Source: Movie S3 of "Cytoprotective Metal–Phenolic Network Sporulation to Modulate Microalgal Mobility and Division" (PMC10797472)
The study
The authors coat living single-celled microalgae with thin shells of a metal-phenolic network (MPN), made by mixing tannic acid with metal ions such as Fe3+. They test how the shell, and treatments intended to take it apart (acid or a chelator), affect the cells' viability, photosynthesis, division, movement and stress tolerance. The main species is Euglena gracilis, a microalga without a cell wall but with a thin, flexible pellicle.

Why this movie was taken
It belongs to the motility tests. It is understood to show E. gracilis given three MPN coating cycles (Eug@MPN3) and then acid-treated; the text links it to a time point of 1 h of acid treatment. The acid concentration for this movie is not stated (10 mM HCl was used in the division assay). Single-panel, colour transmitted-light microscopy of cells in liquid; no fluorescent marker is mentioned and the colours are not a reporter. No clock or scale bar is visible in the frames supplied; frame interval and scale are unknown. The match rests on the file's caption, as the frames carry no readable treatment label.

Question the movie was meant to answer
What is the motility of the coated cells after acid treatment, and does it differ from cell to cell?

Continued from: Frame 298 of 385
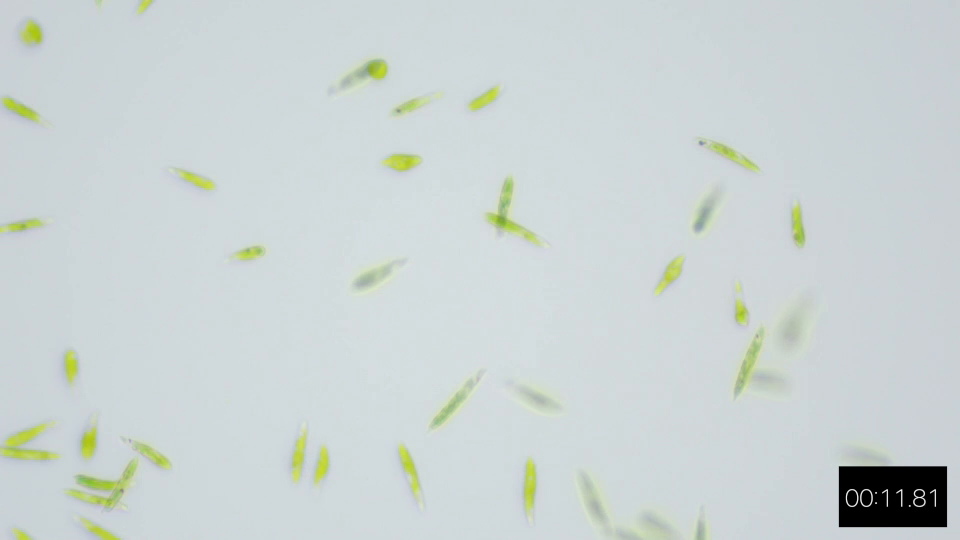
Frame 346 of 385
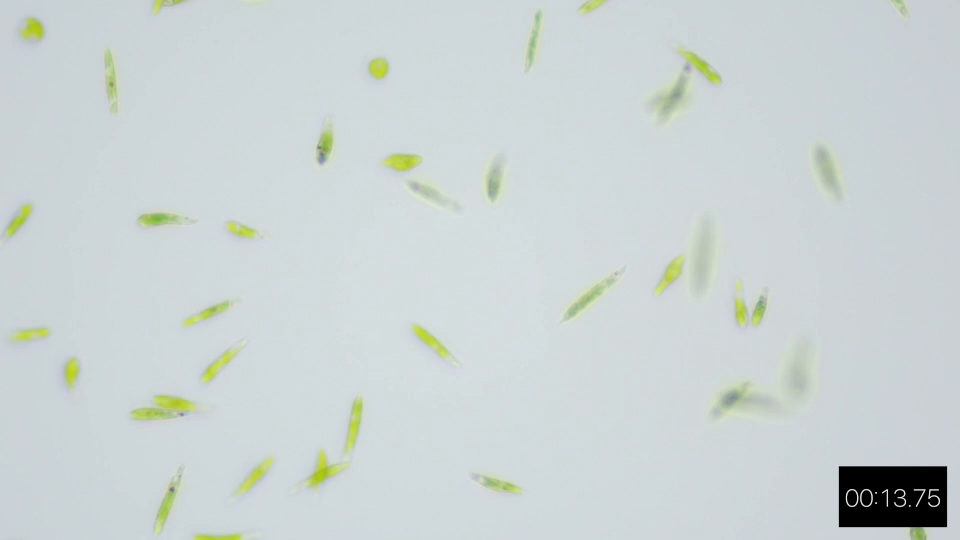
The acid-treated swimmers still make sustained, directed progress, while the anchored cells stay where they are. A long centre-field spindle holds a nearly straight course for about 1.9 s by the clock, covering roughly two body lengths with its narrow, dark-spotted tip in front. Another shows a dark spot at its leading pale tip as it turns. Both fit an anterior eyespot and flagellar pulling.

A right-hand spindle swims past the stationary spindle as it fades from sharply pigmented to grey. Separate depths explain why that passage leaves its neighbour undisturbed, so it says little about adhesion.

The two plump upper cells and the lower-field spindle also keep their places, but the plump lower-left cell creeps by about a fifth of its length, so it is not completely fixed. The pear-shaped cell now only rocks slightly. A rounded upper-left cell stays put but becomes notched, probably by curling its pellicle or rolling. The lower-left gathering spreads out again, further evidence against shell-driven clumping.

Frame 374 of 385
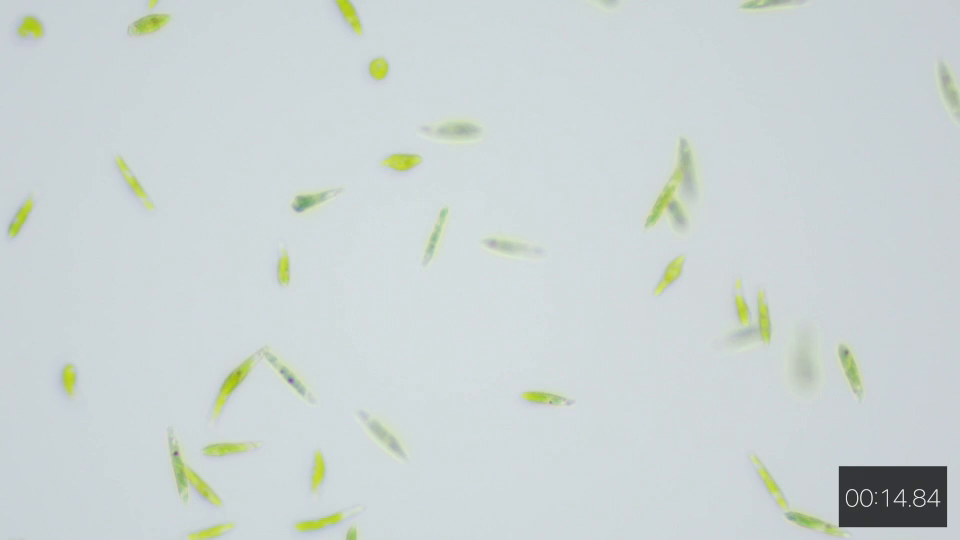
The acid-treated swimmers still drive and steer strongly. A grey right-hand cell covers roughly three body lengths in 1.1 s, sharpening into a well-pigmented spindle. Its pale, narrow tip leads and its dark spot trails, and a tailed cell on the left also advances about two and a half lengths, narrow end first. Both match the usual heading of uncoated cells in the companion movie, so they are probably swimming forward, and the trailing spot is probably not the eyespot.

The swimmer beside the pear-shaped cell darkens, pivots and fades to grey, while another resolves from a dark overlap and draws up in its place. A left-field cell bends, becomes compact and dark, then re-extends within about 0.3 s, which favours tipping.

The plump upper cells, stationary spindle, pear-shaped cell, plump lower-left cell and lower-field spindle keep their places. A swimmer passes close to one plump upper cell while both are in focus, without moving it. This modestly favours adhesion there, but does not exclude retained shell or acid injury.

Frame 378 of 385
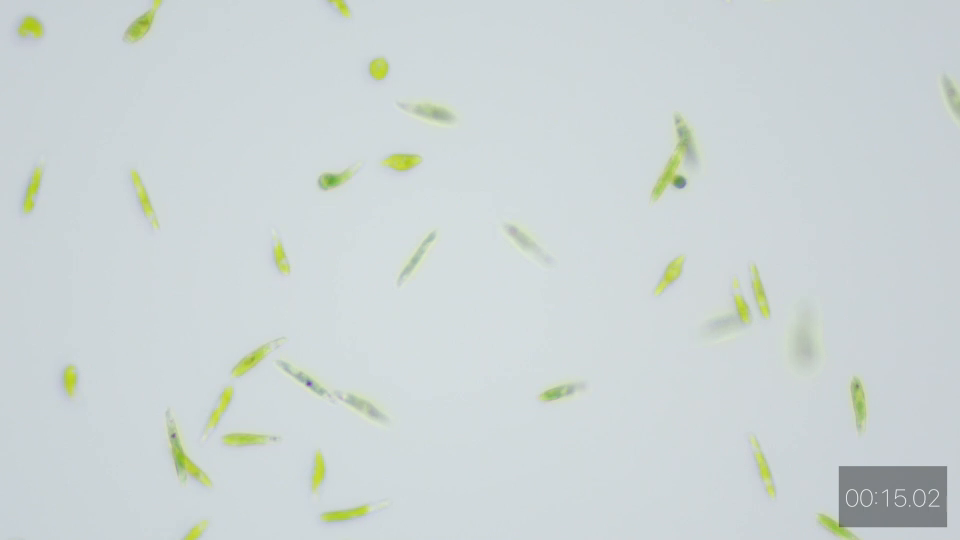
The acid-treated swimmers are still beating and steering, and cell overlap explains another odd form. Left of centre, what looked like one long, bent cell separates into two spindles within 0.18 s. Nearby, two grey swimmers on opposing courses now meet nearly end to end, so this apparent chain need not mean that shell joins them. In the upper-right cluster, a blurred grey cell shrinks to a sharp, dark disc, too fast for typical pellicle contraction and fitting another tip toward end-on.

A right-hand swimmer advances about half a body length while swinging its axis slightly, pale tip first and its larger dark spot trailing. The tailed left cell also keeps moving narrow end first, the usual forward heading. A lower-field spindle turns by roughly 30° as it creeps forward.

The plump upper cells, stationary spindle, pear-shaped cell, plump lower-left cell and lower-field spindle remain in place. Motility is still uneven, and its cause unresolved.

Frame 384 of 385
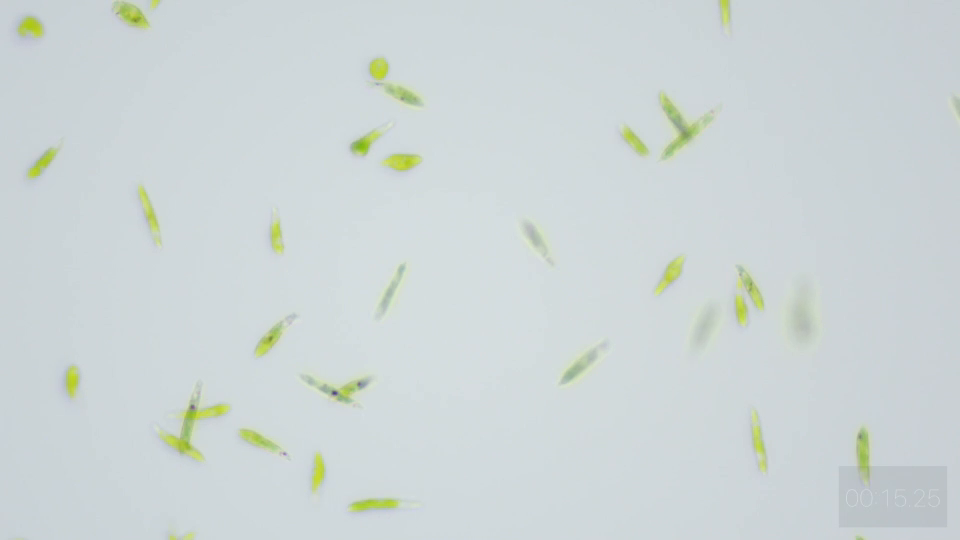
The acid-treated swimmers are still propelling and steering themselves as the movie nears its end. In the upper-right cluster, the dark disc lengthens within about 0.1 s and three separate spindles emerge, supporting end-on tipping over pellicle contraction or shell. The apparent end-to-end chain changes from nearly straight to a crossing V as one cell swings its axis, so a stiff shell bridge is unlikely, though the two still overlap. The spot-trailing right-hand swimmer advances nearly a body length, and the tailed left cell does about the same, narrow end first; both are probably pulled forward by an anterior flagellum.

The two plump upper cells, stationary spindle, plump lower-left cell, lower-field spindle and notched cell hold position, even as swimmers come close to both plump cells. The pear-shaped cell barely shifts.

Motility after acid is therefore widespread but clearly differs from cell to cell. Against the companion movie, where coated cells stay put and uncoated cells swim, these cells behave mostly like uncoated ones, which fits recovery after acid. Whether adhesion, retained shell or injury holds the others is not shown, and following the same cells through treatment would be needed to prove recovery.

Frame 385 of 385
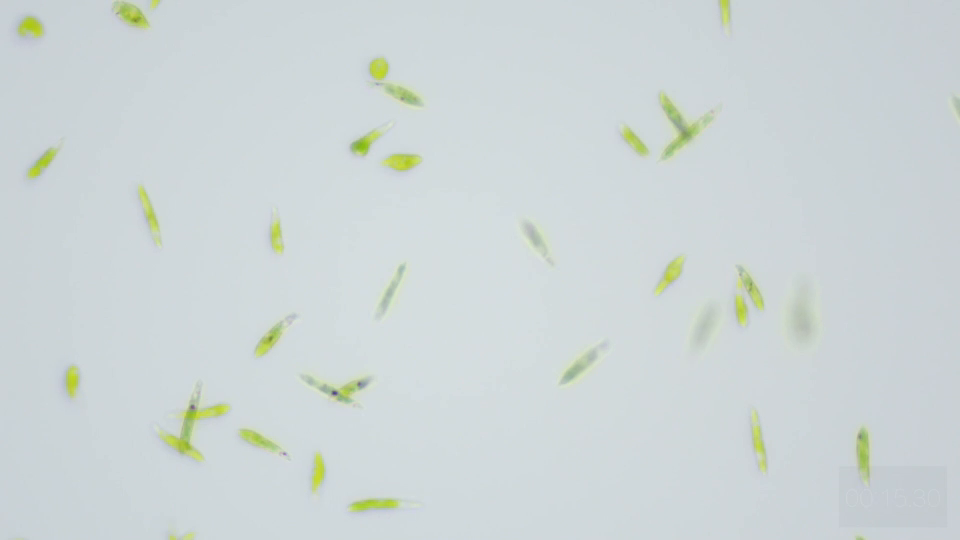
The cells show no visible change in this last step. The clock advances by about 0.05 s, yet every swimmer, including the spot-trailing right-hand cell and the blurred cells at other depths, keeps exactly the same position, heading and focus. Flagella beating independently would not all stop at once, so this is almost certainly a repeated image, as seen early in the movie, and not a pause in swimming. It therefore adds nothing about the anchored cells either; the evidence that they are stationary comes from the longer intervals, when neighbours crossed the field around them.

The movie's answer stands: after acid treatment many cells swim, turn and bend, while a minority stay put or only pivot. Retained shell, adhesion and acid injury remain possible reasons for that difference.

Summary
*Euglena* swims by beating an anterior flagellum, while sliding pellicle strips let its body bend or round up. In these MPN-coated, acid-treated cells, both functions appear to persist widely, although flagella are not resolved. From about 0.2 s, many cells advance along their own axes in different directions, and by 2.4 s they have rearranged the field. Moving cells travel at about 1.5-2 body lengths per second over short steps from start to end. Most lead with a pale, narrow end, as uncoated cells do in the companion movie, so they are probably swimming forward. Compact dark forms often lengthen again within 0.1-0.4 s, so most are probably cells tipping end-on.

A V-shaped pair stays joined from the early frames until it leaves the lower edge near 10 s, travelling at about a body length per second.

A mid-field spindle and one plump upper cell hold their places throughout. A second plump upper cell also stays put but slowly changes from oval to round between about 3 and 8 s. The plump lower-left cell creeps most of a body length by the end, and a lower-field spindle that pivots at about 4-6 s then nearly stops. A right-hand cell begins rounded, draws out into a pear by about 3.6 s, pivots for several seconds and shifts by about half a body length or more.

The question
After acid treatment many cells swim and steer, and motility clearly differs between cells: some cover several body lengths in 1-2 s, some pivot or creep, and a few stay in place. Frames 7 and 63 establish the split, frames 117, 202 and 298 show bending, steady swimming and pivoting, and frames 346-384 show it persisting. About 15% of the in-focus cells are still in place after 1 s. In the study's companion movie the same measure gives about 21% for uncoated cells and 94% for coated cells, which are mostly round. Cells that blur, overlap or leave count as moved, so these fractions are rough, but the contrast is large and fits motility returning after acid. It is not proof, because these are not the same cells before and after, the shell is not visible here, and there is no scale for absolute speeds. Why some cells stay still is not shown.

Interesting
First, one plump upper cell becomes about a quarter shorter and a fifth wider without leaving its place, while its equally still neighbour keeps its shape. Tipping would not widen it, so its pellicle is probably contracting slowly while propulsion is lost. I am fairly confident of the shape change, less of its cause. High-speed imaging of its flagellum, with a viability dye, would test this.

Second, the right-hand cell starts round, like the coated cells in the companion movie, then lengthens and thins into a pear and swings its narrow end by 60-90° around a nearly fixed blunt end (frames 63-298). In the companion acid movie, coated cells push out similar necks within minutes of adding HCl. It may be a late, partly released cell, held by shell remnants or ordinary surface sticking. The shape change and pivoting are clear, the cause is not. Labelled MPN, non-stick chambers and gentle flow, with uncoated acid-treated controls, could separate these.

Third, the V-shaped pair keeps one contact point for nearly 10 s, although other crossing swimmers part freely. It could be a cell late in longitudinal division, or two cells stuck by shell. Dividing *Euglena* lose the emergent flagellum and cannot swim until new ones grow [PMC8537169], so a swimming pair would have to be near the end of division. I have moderate confidence that they are joined and low confidence in why. Following such pairs to separation, with a nuclear stain and labelled MPN, would decide.

